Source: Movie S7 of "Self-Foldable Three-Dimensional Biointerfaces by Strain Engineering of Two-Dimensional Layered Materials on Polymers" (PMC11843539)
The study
The authors make thin films of a layered material (graphene, hexagonal boron nitride or molybdenum disulfide) on the polymer parylene-C that fold into small tubes, and test them as scaffolds for cardiomyocytes differentiated from human induced pluripotent stem cells (hiPSCs, line WTC-11).

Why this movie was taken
It is part of the characterisation of the cardiac differentiation, before cells are seeded on the films. It shows differentiated cells on day 14 of the protocol in a 12-well plate. Cells had been treated with CHIR99021 from day 0, then IWR-1-endo, and put through a lactate-based cardiomyocyte selection from day 9. There are no films or tubes in this culture. It is a single greyscale transmitted-light view with no fluorescent marker; the exact imaging mode is not stated. Scale bar 200 µm. There is no printed clock, and the frame interval and playback speed are not stated.

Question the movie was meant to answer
What do the cells look like and do at this stage of differentiation; is there any movement, and if so where in the field and with what timing?

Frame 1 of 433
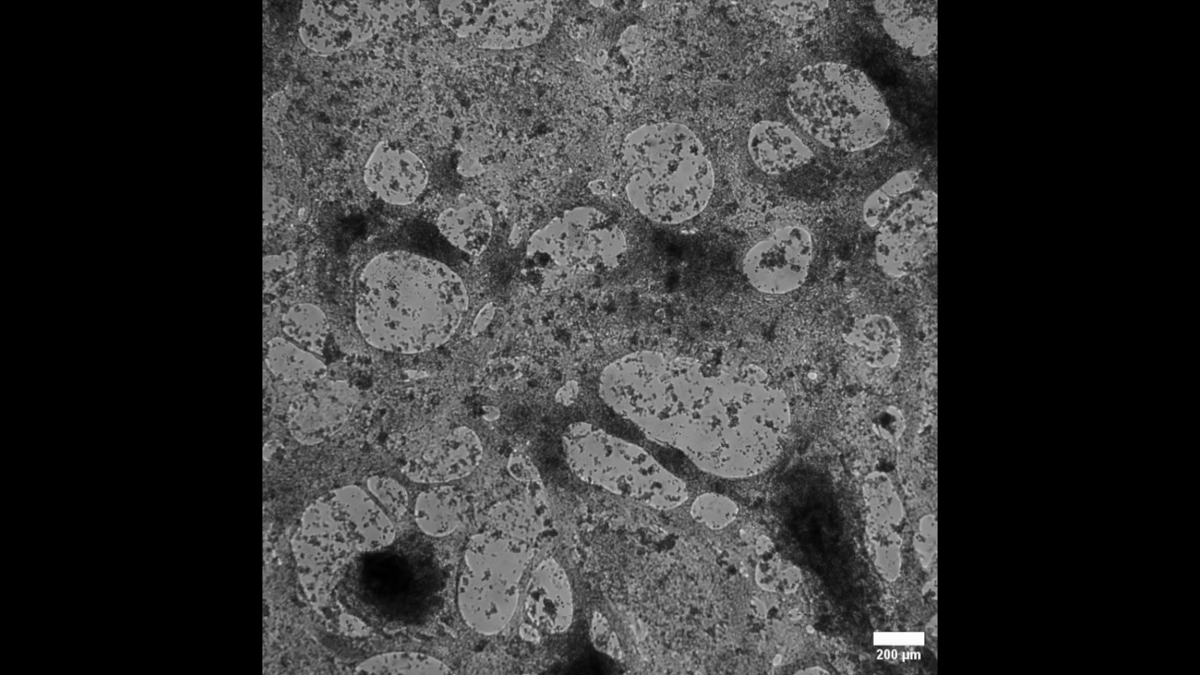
By day 14, these hiPSC-derived cells form a dense, interconnected sheet on the well floor. CHIR99021 activated Wnt signalling to push them toward mesoderm, IWR-1-endo then blocked Wnt to favour cardiac fate, and lactate medium from day 9 should have spared cardiomyocytes, which can burn lactate, while starving glucose-dependent cells.

The sheet is broken by rounded, cell-free openings, many 200-400 µm across and the largest over 700 µm. Their smooth, curved rims and the narrow strand between two of them suggest tissue under tension that has drawn back from gaps, probably left by dying or detached cells. Dark clumps scattered in the openings are probably dead cells and debris from selection, though transmitted light cannot confirm this. The very dark patches and ridges are where cells pile up too thickly for light to pass easily.

In such cultures, cardiomyocytes depolarise spontaneously, calcium entry triggers sarcomere shortening, and gap junctions pass excitation between neighbours. The movie tests whether that happens here: whether tissue shortens and relaxes rhythmically, and whether separate regions, linked around the openings, beat together. A single frame shows neither contraction nor cell identity, so this is only the reference shape, at an unknown phase of any beat.

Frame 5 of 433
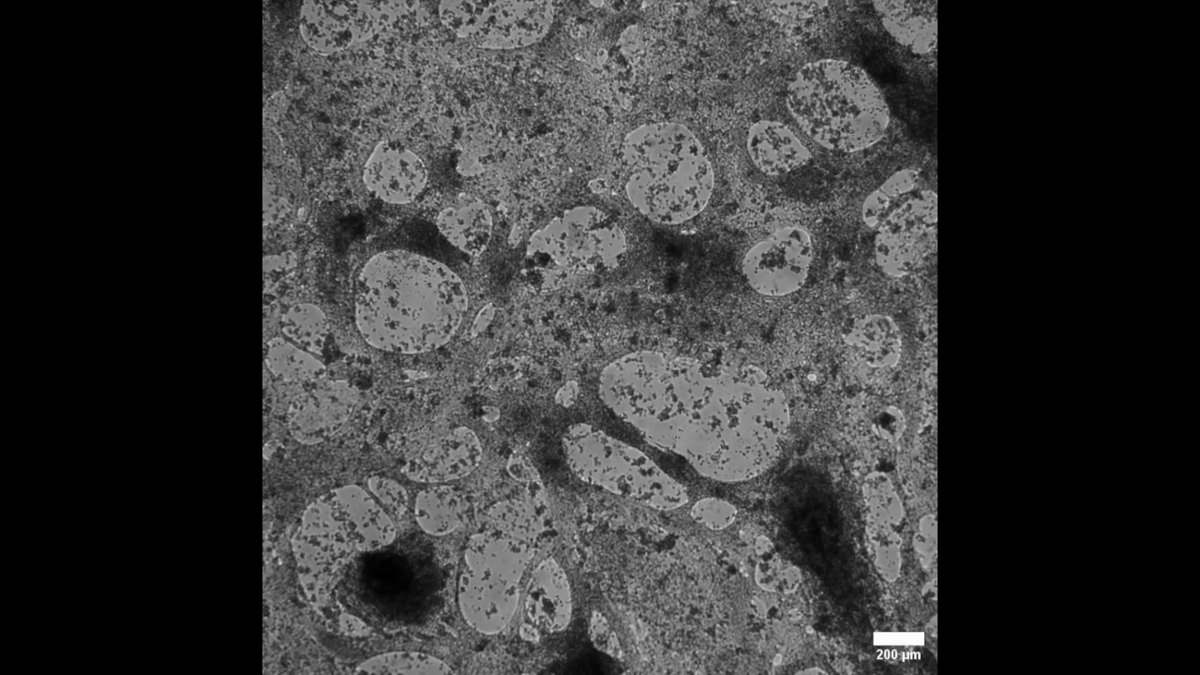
Parts of the sheet are now moving, the first direct sign of mechanical activity in this culture. The lower rim of the largest opening draws outward by roughly 15 µm and the tissue bridge beneath it by just over 20 µm, so the small opening just beyond is slightly squeezed as the large one expands. The lower rim of the oval right of the central tissue creeps toward that tissue by nearly 10 µm, and the far rim of an oval opening near the upper right pulls outward by about 10 µm. The dark strand on the left barely moves, although tissue in the upper-left corner does. Debris inside the openings stays essentially in place and rims move in different directions, so this is local tissue deformation, not stage drift.

The simplest explanation is cardiomyocytes shortening and pulling on passive neighbours and free edges. The half of the bridge toward the dense ridge at its lower right shortens by about 20 µm, while tissue across the small openings stays within a few micrometres, so the pull may come from within the bridge. Relaxation from an already contracted state could look the same, because the resting shape is unknown. Rhythm can be judged only if the rims return and the motion repeats.

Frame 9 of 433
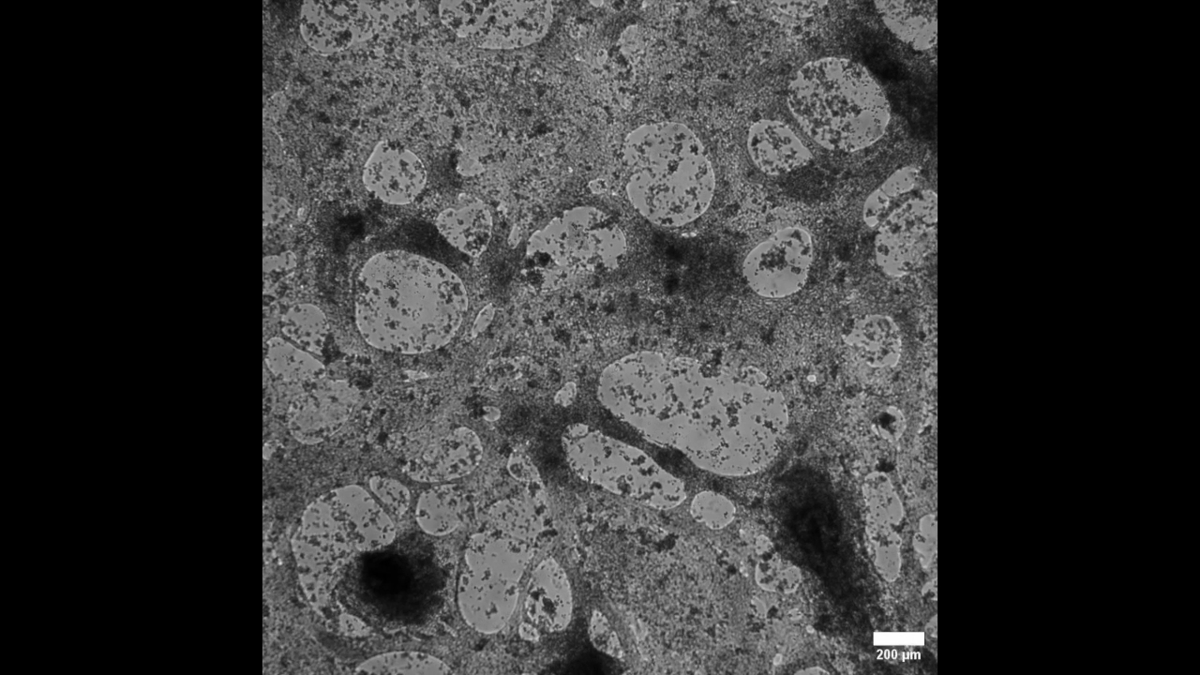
The sheet has reversed direction around the largest opening, so its tissue is deforming back and forth rather than retracting steadily from the gap. After a brief pause at its outward position, the opening's lower rim moves inward over about three frames by roughly 20-25 µm, past where it began. The bridge follows, sliding toward its own upper-left end, and the small opening beneath it widens again.

The bridge is probably shortening by itself: its upper-left half loses roughly 40 µm of a length near 400 µm, about a tenth, while its other half is stretched. The central tissue cannot be hauling it in, because the upper rim of the largest opening, which lies between them, stays within about 1-2 µm. Cardiomyocytes contracting along the bridge would do this; elastic recoil after the earlier stretch could contribute.

Separately, the lower rims of two openings above the central tissue continue toward that tissue by about 10 µm, and the upper-right oval's far rim continues outward. The left-hand strand remains nearly still, so strong motion is regional. One reversal establishes neither the resting shape nor a rhythm.

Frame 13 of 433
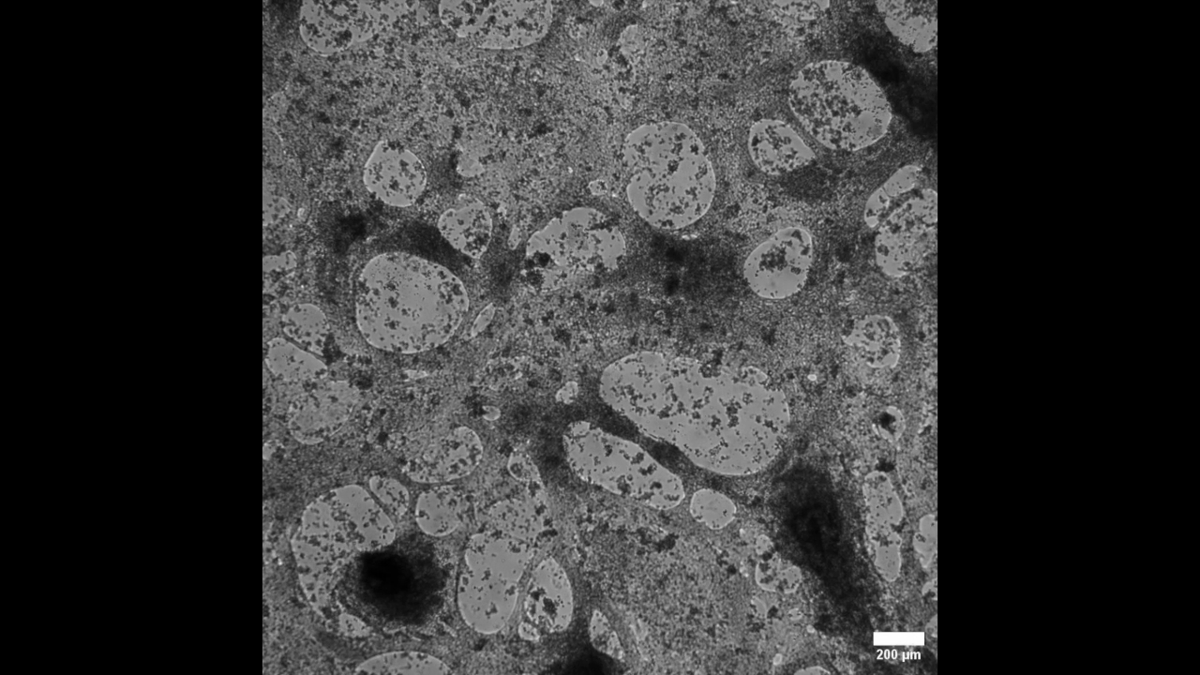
Contraction is passing from the bridge to the tissue above it. The bridge moves inward for two more frames, by a further 20 µm or so, stops near frame 11 and begins to ease back. Shortening is by then fastest in the tissue right of the largest opening, and over the next two frames in a band that takes in the central tissue and the left side, which was almost still until now. The dark strand between two left-hand openings shifts by roughly 10 µm toward the larger one, extending one opening and slightly flattening the other. The lower rims of the openings above the central tissue are drawn about 10 µm further toward it, the right-hand oval reaching its greatest stretch near frame 12.

This order, bridge first, then centre and left nearly together, suggests cardiomyocytes activated in turn, as excitation spreads through gap junctions, although tension transmitted through the sheet could also delay the motion. Without a known frame interval, the delay gives no conduction speed. The upper-right oval's far rim is the first part above to turn back: it is outermost near frame 11 and has returned by about 10 µm. The sheet therefore does not move in unison, and regions that contract early are already recovering while others are still shortening.

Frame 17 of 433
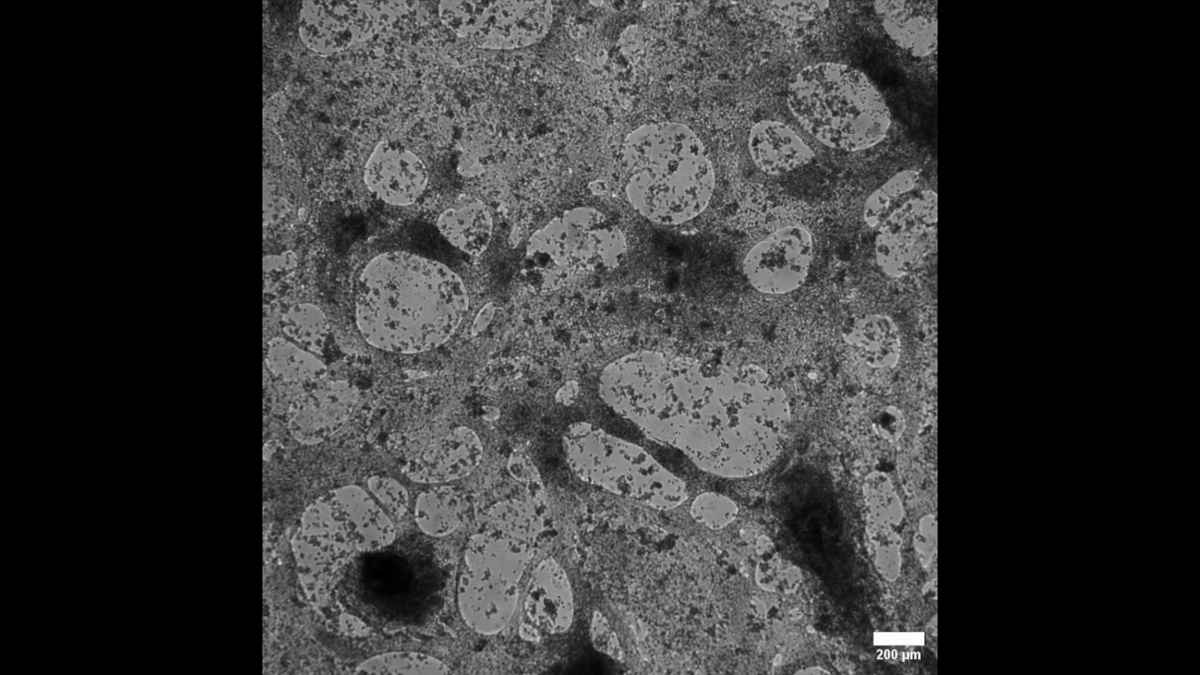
The central tissue is relaxing while its neighbours above are contracting. The lower rims of the two openings above the central tissue draw back by roughly 17-20 µm in four frames, faster than they approached, which had taken about ten. Over the same frames the tissue between the dark upper-right ridge and the central region shortens by about 25 µm over a length near 450 µm, so the return is probably part recoil and part a pull from upper-right cardiomyocytes that now contract in their turn. The tissue below the pulled rims is quickly stretched back.

Below, the lower rim of the largest opening eases outward again by about 10 µm and the bridge returns with it. The left-hand strand comes back by about 10 µm.

The return completes the excursion and makes cardiomyocyte contraction the best reading, handed from region to region rather than performed by the whole sheet at once. In the regions that are recovering, calcium is probably being pumped back into the sarcoplasmic reticulum and out of the cells, letting cross-bridges detach. Left and centre recover together, consistent with coupling, electrical or mechanical. A regular rhythm still needs further cycles.

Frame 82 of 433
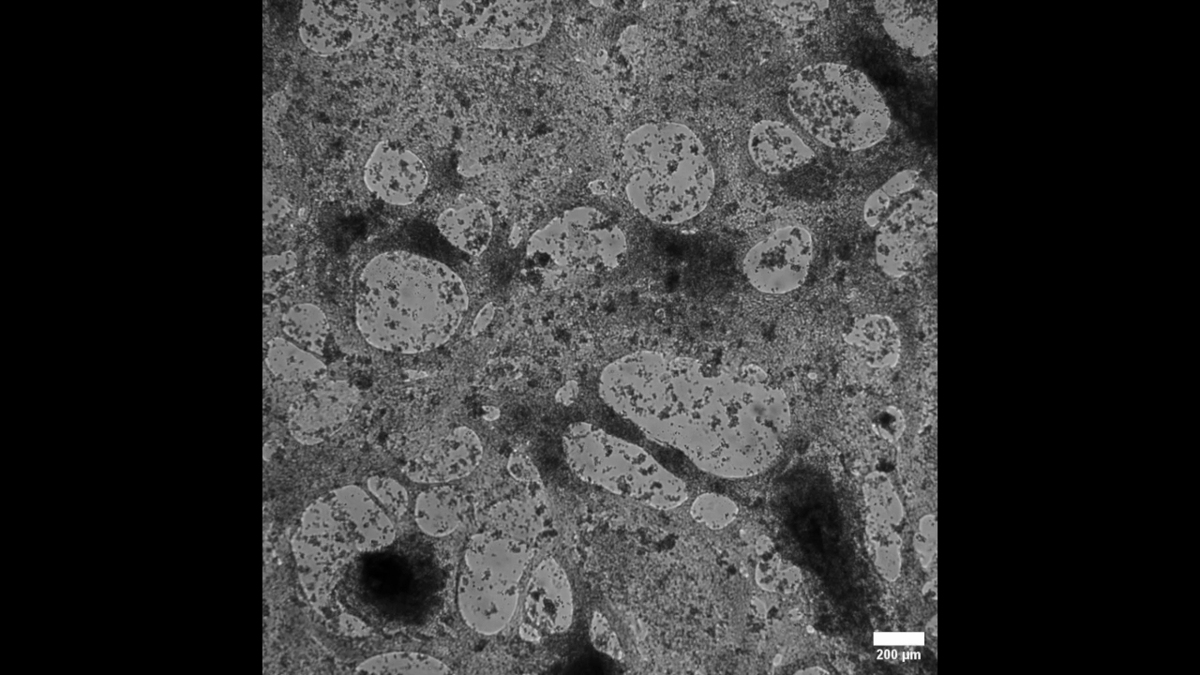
The sheet is beating repeatedly and returns to the same state, supplying the repetition the earlier notes lacked. At matching phases, the openings, bridge and dense ridges look essentially unchanged, so successive contractions have not noticeably torn or remodelled the tissue.

A cycle takes about 16 frames and never leaves the whole sheet at rest. First the bridge moves outward by about 20 µm within five frames. It then moves inward by about 40 µm in four to five frames, carrying the largest opening's lower rim about 30 µm. The oval above the central tissue meanwhile stretches toward that tissue over about ten frames, peaks some three frames after the bridge is innermost, and recovers in about five. The bridge shows the quick stroke and slower return expected of shortening cardiomyocytes. The oval shows the reverse: its rim is drawn down slowly and pulled back quickly when tissue above it shortens.

Shortening therefore travels, in the same order each time, from the bridge through the central tissue to the upper part of the field. This favours spontaneously paced cardiomyocytes activated in sequence, though mechanical pulling between neighbours could add to the delays. Without a frame interval, beat rate remains unknown.

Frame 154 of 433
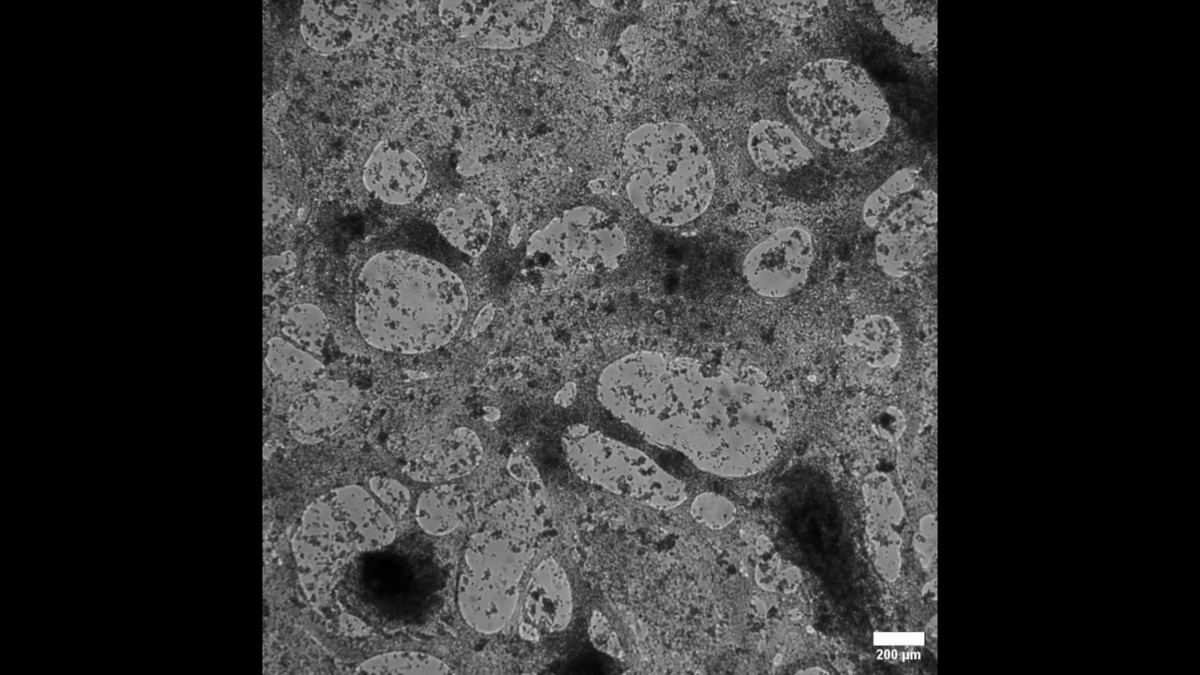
The sheet keeps beating without visible fatigue or damage. Cycle length is still about 16 frames, so roughly four beats have passed, and the same openings, bridge and ridges persist. Their differences now are mainly of phase: the bridge is midway through its inward stroke, and the oval right of the dense central tissue and the upper-right oval are each stretched by roughly 12-15 µm relative to the previous note.

In the latest cycle, the central oval shortens back within about five to six frames and is relaxed before the bridge reaches its outermost position. The oval has already been stretching again for about four frames when the bridge snaps inward, so the snap does not start that stretch. Central tissue is first drawn toward the bridge side slowly, probably as the upper tissue that pulled it away relaxes, and its own faster shortening comes later.

Such a steady order suggests a stable source of excitation and repeatable spread through gap junctions, although tissue stiffness could also shape the delays. Transmitted light shows neither voltage nor calcium, so where each beat starts remains unknown.

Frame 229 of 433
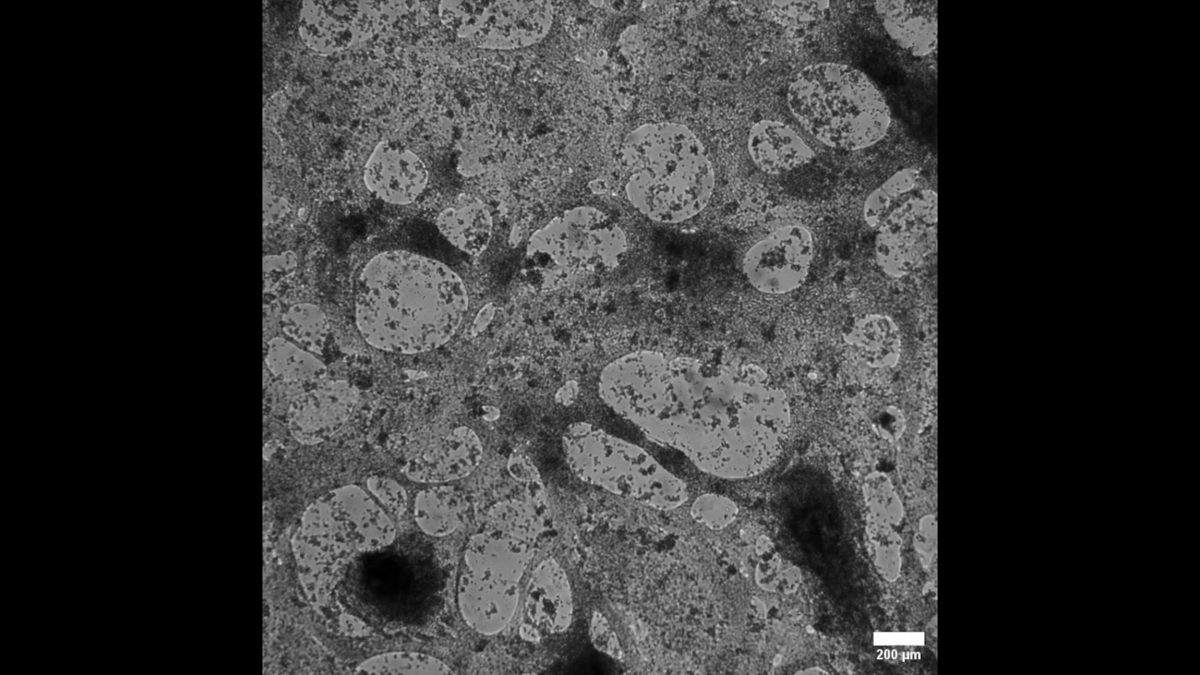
The cardiomyocyte sheet keeps its rhythm and its shape through roughly another four to five beats. In the latest cycle the bridge drifts outward, snaps inward within about two frames, and the central oval reaches its greatest stretch shortly after. Both ease back over the next 6-8 frames, and the tissue ends where the cycle began, about 16 frames earlier. That snap falls almost where counting 16-frame cycles from the earlier contraction predicts, so timing has slipped by no more than a frame or two.

Such regularity fits intrinsic pacing. In other hiPSC-derived cardiomyocytes, weak inward-rectifier potassium current, pacemaker current and calcium cycling let the membrane drift to threshold unprompted; which of these dominates here is unknown.

The openings neither enlarge nor tear further, so cell junctions and attachment to the well probably withstand the repeated load, and each stretch is recovered elastically. The gaps thus look established before filming rather than actively torn open by beating.

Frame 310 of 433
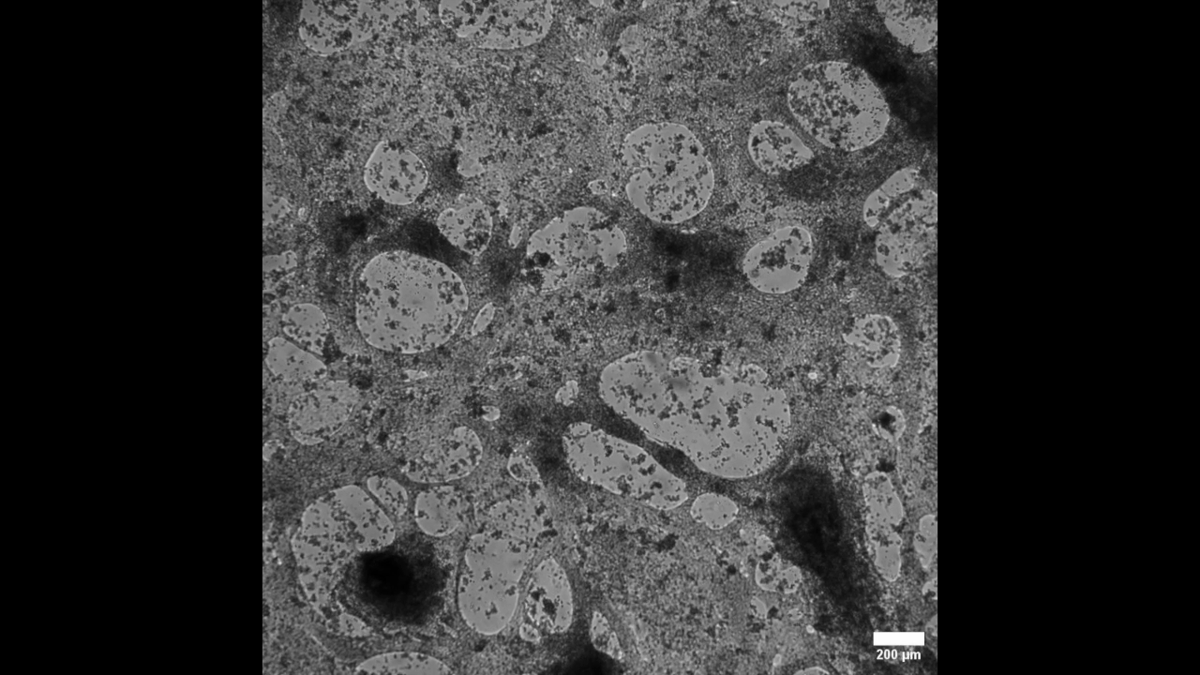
The sheet continues beating through about five more cycles with no lasting change in shape, so its cardiomyocytes keep repeating the same contraction rather than tiring or pulling the tissue apart. In the latest cycle, the bridge shifts outward by about 20 µm, then moves inward by about 40 µm within five frames. The central oval begins to stretch while the bridge is still moving outward, takes about ten frames to reach its greatest stretch, just after the bridge is innermost, and recovers in about five. The tissue ends close to its shape of 81 frames, or five cycles, earlier.

The same order at a cycle of still about 16 frames, with strokes of unchanged size, argues against a shifting source of excitation or irregular beats, at least at this resolution. Recovery of the same shape also suggests that calcium is cleared well enough between beats to prevent a growing contracture, though no calcium signal was recorded.

Blurred material over the largest opening has drifted while the rims kept their position. It is probably loose cells or debris in the medium, unlike the clumps below, which mostly stay put and are probably attached to the well floor.

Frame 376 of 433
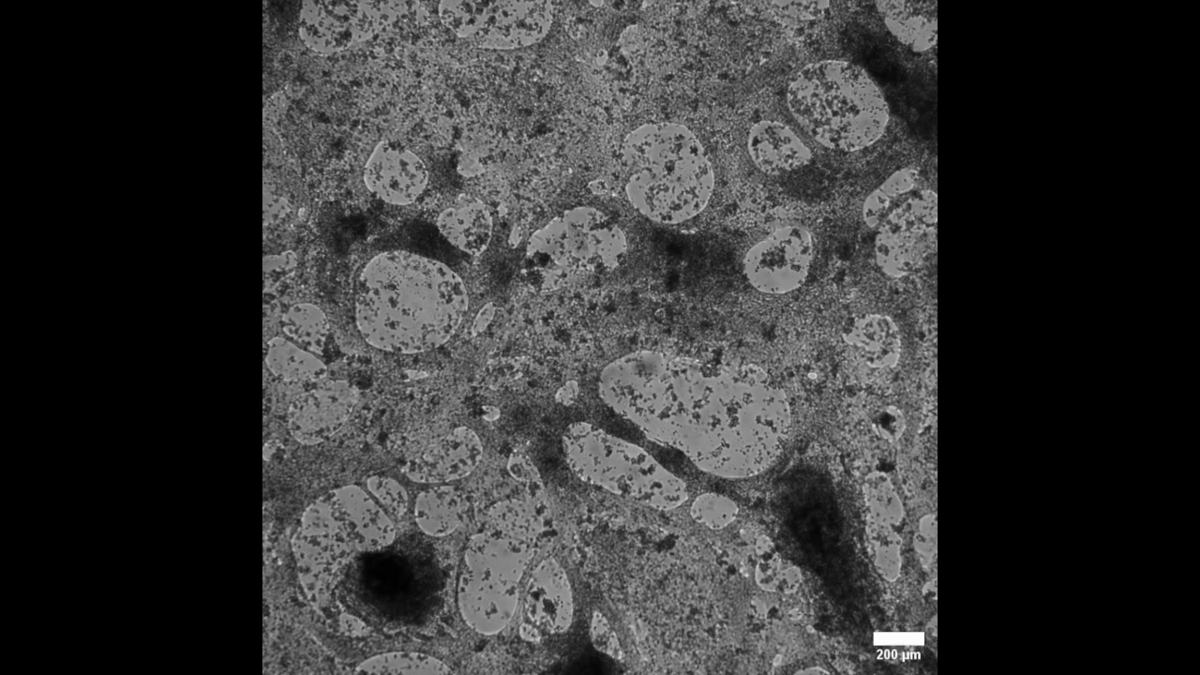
The cardiomyocyte sheet is still beating after roughly four more cycles, with the same order of movement and no lasting change in its openings, bridge or dense ridges. In the latest cycle the bridge moves outward by about 20 µm, then inward by about 40 µm within four to five frames. The central oval, already stretching before this stroke, reaches its greatest stretch about when the bridge is innermost and is relaxed about six frames after that.

This stroke comes three to four frames later than counting exact 16-frame cycles from the contraction near frame 219 predicts. Both a period slightly above 16 frames and a small slowing contribute: beats averaged about 16.15 frames apart up to that contraction and have averaged about 16.4 since. A lengthening of 1-2% is small for spontaneous pacing, and a slight cooling of the medium on the microscope or slow metabolic change could cause it; uneven recording could mimic it. A stable source of excitation with repeatable spread remains the best reading, and calcium handling is probably keeping pace with the load.

Of the two blurred patches over the largest opening, only one remains while the rims keep their shape, supporting loose material above the sheet rather than attached, contracting tissue.

